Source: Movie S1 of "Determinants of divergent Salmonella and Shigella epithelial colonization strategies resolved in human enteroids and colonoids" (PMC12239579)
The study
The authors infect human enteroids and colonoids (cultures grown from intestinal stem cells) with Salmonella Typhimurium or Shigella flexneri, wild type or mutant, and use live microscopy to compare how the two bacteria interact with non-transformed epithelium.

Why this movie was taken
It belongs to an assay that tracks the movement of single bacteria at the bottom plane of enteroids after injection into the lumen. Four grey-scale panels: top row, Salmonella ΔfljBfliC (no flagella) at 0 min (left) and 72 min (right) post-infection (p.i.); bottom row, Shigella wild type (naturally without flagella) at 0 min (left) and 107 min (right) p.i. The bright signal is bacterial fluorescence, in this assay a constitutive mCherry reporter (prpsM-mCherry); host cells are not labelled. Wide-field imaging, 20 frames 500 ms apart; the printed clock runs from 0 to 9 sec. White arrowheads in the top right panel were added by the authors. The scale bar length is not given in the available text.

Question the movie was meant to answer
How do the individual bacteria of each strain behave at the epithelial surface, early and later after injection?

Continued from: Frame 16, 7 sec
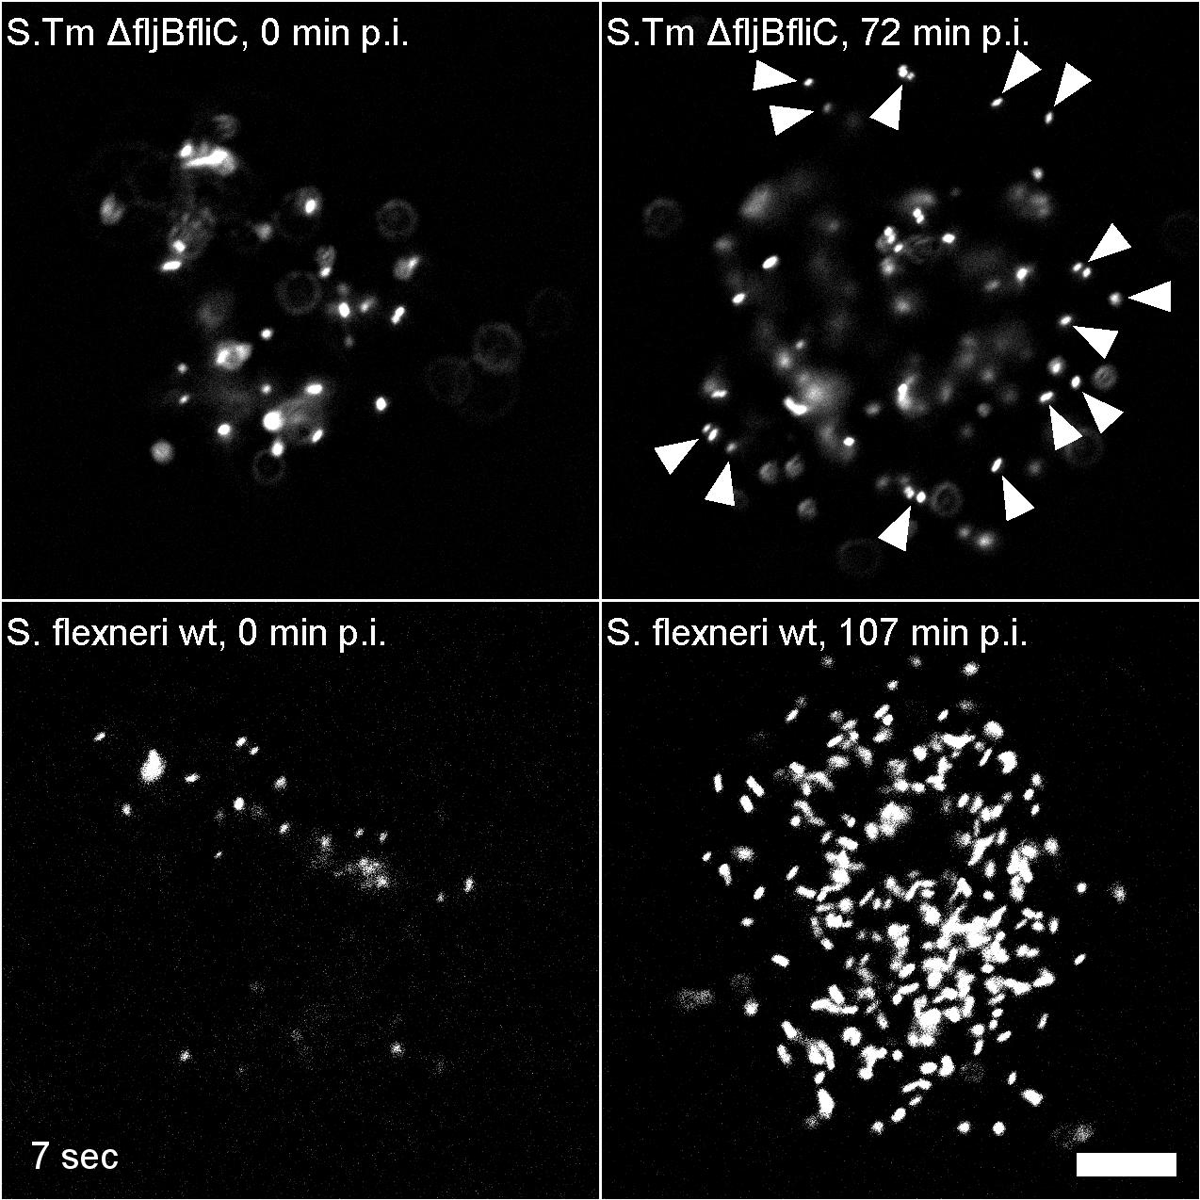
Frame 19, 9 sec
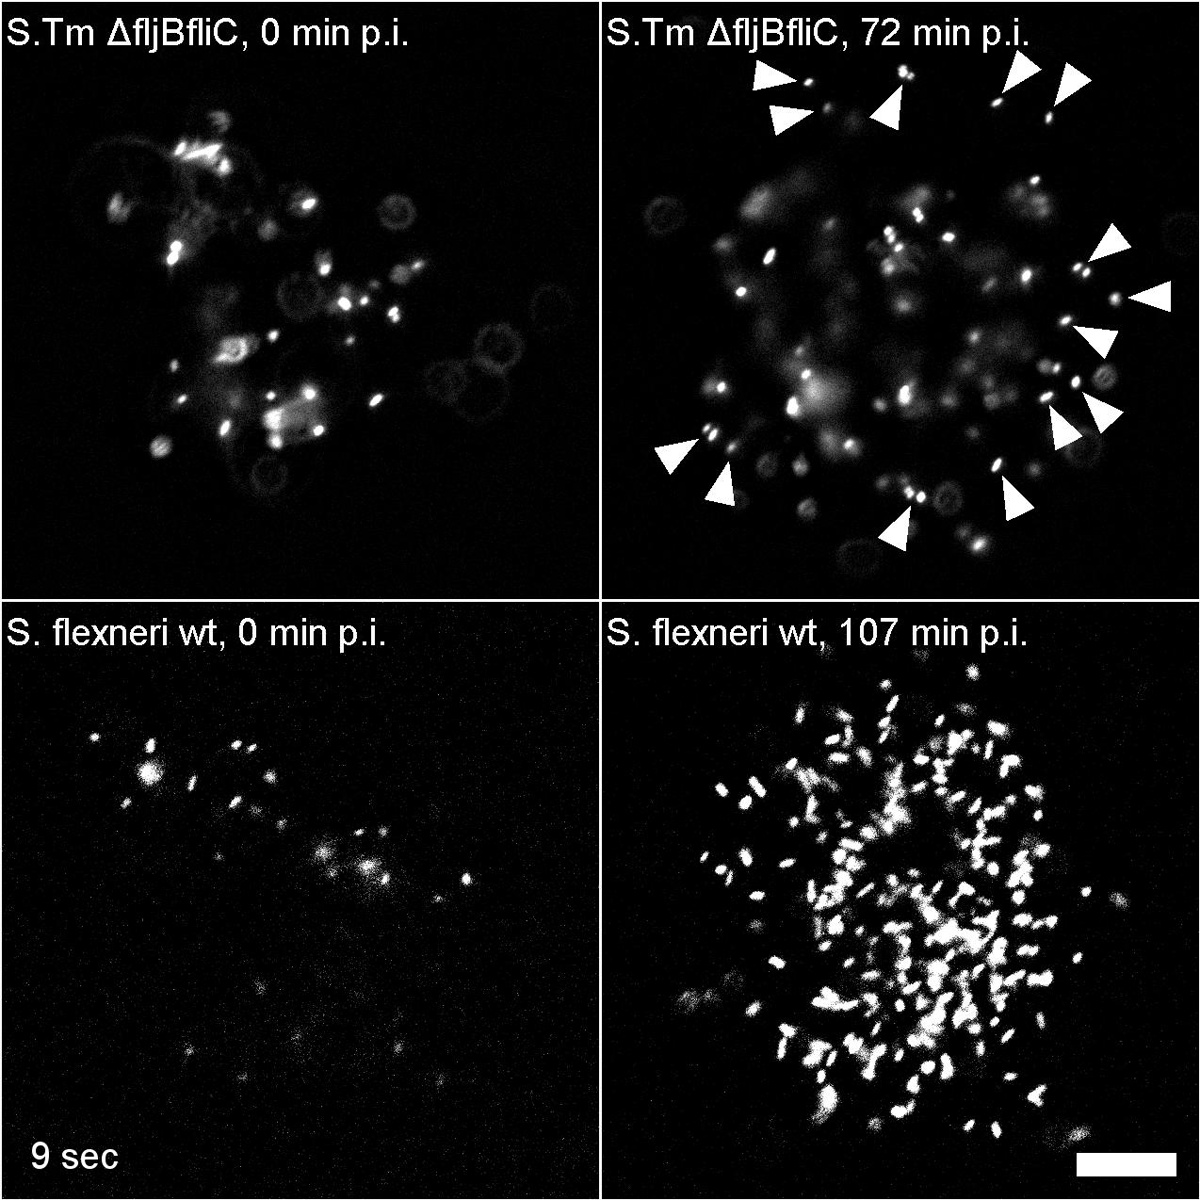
Across the whole nine-second recording, a set of flagella-less Salmonella stays fixed at the 72-minute epithelium, whereas Shigella remains free even at 107 minutes. Every arrowheaded ΔfljBfliC cell again keeps its position and angle, and some unmarked cells toward the centre have done so too; about half of the Salmonella that can be followed are held. Close by, an out-of-focus cell drifts off a sharp edge neighbour and another cell sharpens, so free bacteria also enter the focal plane, as well as leaving it.

At 107 minutes, a compact Shigella clump opens into a loose chain, and sparse edge rods, where crowding cannot explain their behaviour, shift or tilt. None of the Shigella that can be followed has stayed put. Binding deep in the crowd, where rods overlap, is harder to exclude.

Neither strain swims, so lack of motility alone probably does not explain the difference. In other work, Salmonella uses adhesins such as SiiE and its type III system to engage apical surfaces (PMC6375660, PMC6272769); these may act here, but the movie tests neither.

At 0 minutes, both strains still jiggle and turn, and some Shigella fade from focus.

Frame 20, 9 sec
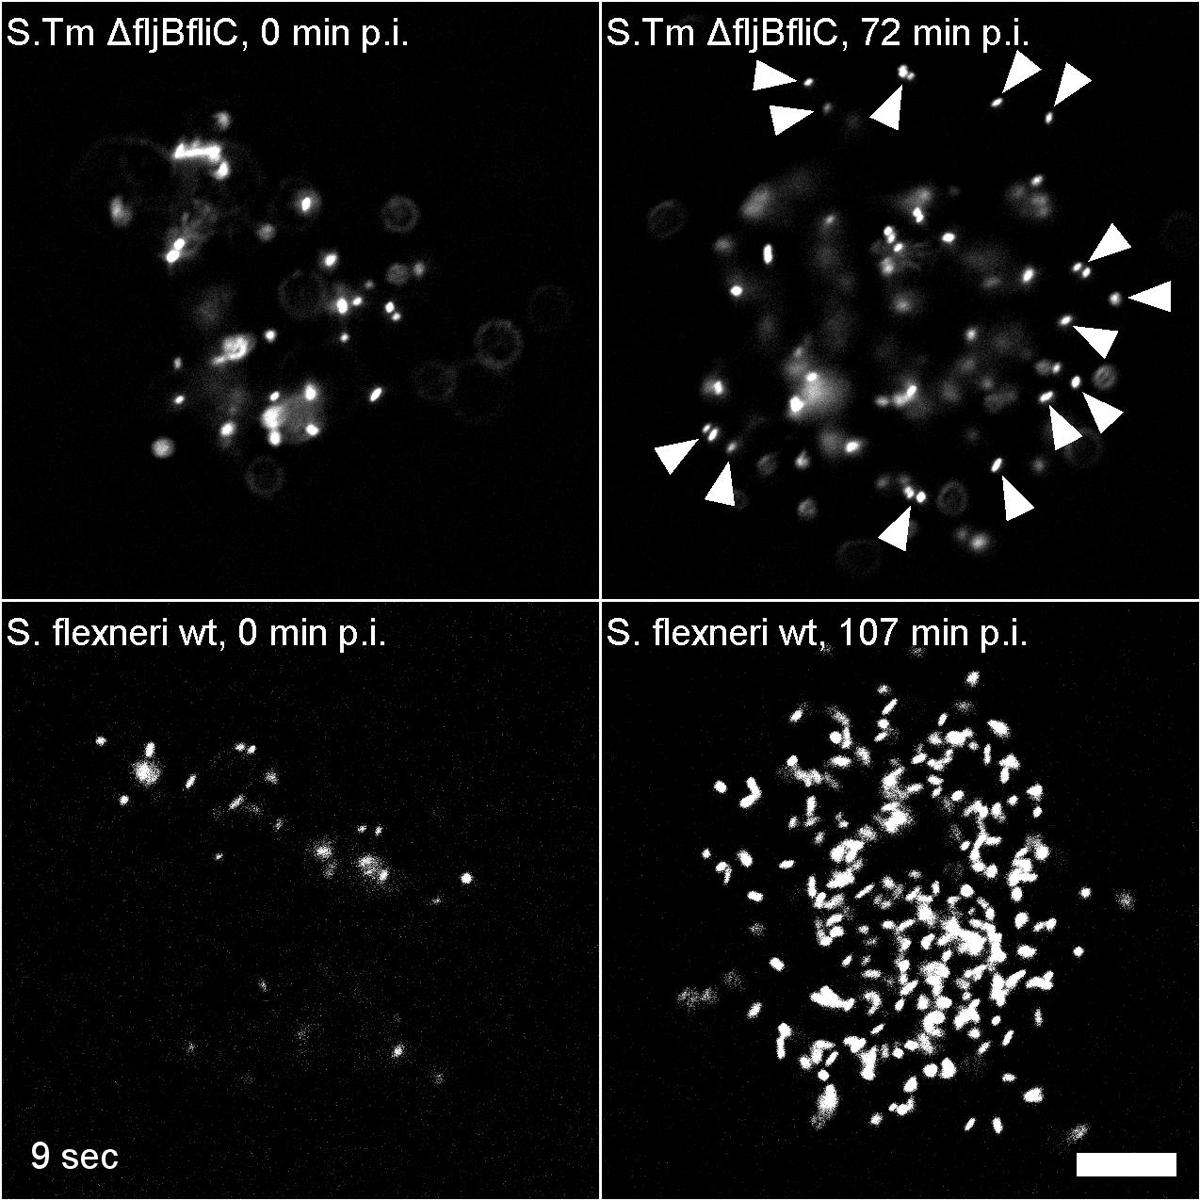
Half a second is enough for a free rod to move visibly, typically by a fifth to a quarter of its length, which makes the fixed Salmonella stand out. At 72 min, an unmarked rod away from the rim swings from oblique to nearly upright and an unmarked edge cell dims out of focus, while every arrowheaded ΔfljBfliC cell keeps its position and angle. With thermal motion acting this fast, those cells have resisted many chances to turn during the recording, as expected of bacteria docked on or inside the epithelium.

Shigella at 107 min has had longer to engage the surface, yet two neighbouring rods at the sparse edge meet end to end as a V, another edge rod rounds up as if tipping on end, and the crowd reshuffles around the persistent gap. No edge rod that can be followed has kept its place through the recording, so binding as stable as that of the marked Salmonella is absent or very rare here.

At 0 min, Salmonella rods regroup and Shigella cells pass in and out of focus. Each condition is represented by a single enteroid, so the movie illustrates the contrast but does not measure its frequency.

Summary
Salmonella lacking flagellin and naturally flagella-less Shigella cannot swim. Inside the enteroid lumen they reach the epithelium by settling and thermal motion, and stay only if something holds them. At 0 min p.i., across the clock's 9 seconds, both populations are sparse; rods wander one to two body lengths, turn and move in and out of focus in mostly differing directions. Their squared displacement grows roughly in proportion to time, as expected of Brownian motion, with at most a weak local drift.

At 72 min, the arrowheaded ΔfljBfliC Salmonella keep position and angle from 0 to 9 sec, each within a few hundredths of a body length, while unmarked neighbours turn, shift or leave focus. Free movement in the same field makes docking or internalisation the likely restraint, although trapping at the surface also fits.

At 107 min, Shigella is much denser, probably mainly through settling into the lowest part of the lumen, with growth perhaps adding to it. The crowd rearranges and sparse edge rods shift and rotate; none that can be followed is fixed. In other work Shigella invades apical surfaces poorly (PMC6434113), and abundance here evidently did not produce stable contact.

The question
The movie answers partly: it shows behaviour clearly, but not its cause. Early on, both strains jiggle without directed swimming (0 to 9 sec, 0 min panels). Later, about half of the Salmonella that can be followed are immobile: the bacteria at all 14 arrowheads, plus some unmarked ones toward the centre, match from 0 to 9 sec while other cells move. Shigella stays mobile despite its numbers and longer exposure; even its slowest edge rods shift and turn within one or two seconds. Rods overlapping deep in the crowd are harder to judge one by one. Host cells are unlabelled, so docked, internalised and trapped bacteria look alike. Strain, time and density differ together, and one field per condition gives no frequency.

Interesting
1. Several fixed Salmonella lie beyond the main mobile population, most clearly along one edge. They probably sit on or in the rising side wall of the epithelium, while free cells pool lower down: a companion movie at 60 min shows ΔfljBfliC Salmonella strung along the side epithelium and Shigella gathered at the bottom. Confidence is moderate for the side wall, low for being inside it; labelling epithelial membranes and adding an antibody stain that reaches only extracellular bacteria would test it.

2. Some out-of-focus Salmonella rings near the rim also stay put from 0 to 9 sec at 72 min, while other rings there move. Restraint may therefore extend to other heights on the curved epithelium, so one plane would undercount it. Confidence is high for the stillness, moderate for attachment; fast volumetric imaging with a type III secretion or SiiE mutant would test it.

3. Shigella leaves a persistent gap in its crowd at 107 min while bordering rods change. A clump of shed cells or debris is the leading explanation, because in the companion movie dark clumps make similar holes in pooled Shigella; a bulging epithelial cell or mucus could also exclude bacteria. Confidence is high that the gap persists, moderate about its cause; transmitted light, membrane, mucin and cell-death labels would distinguish these.

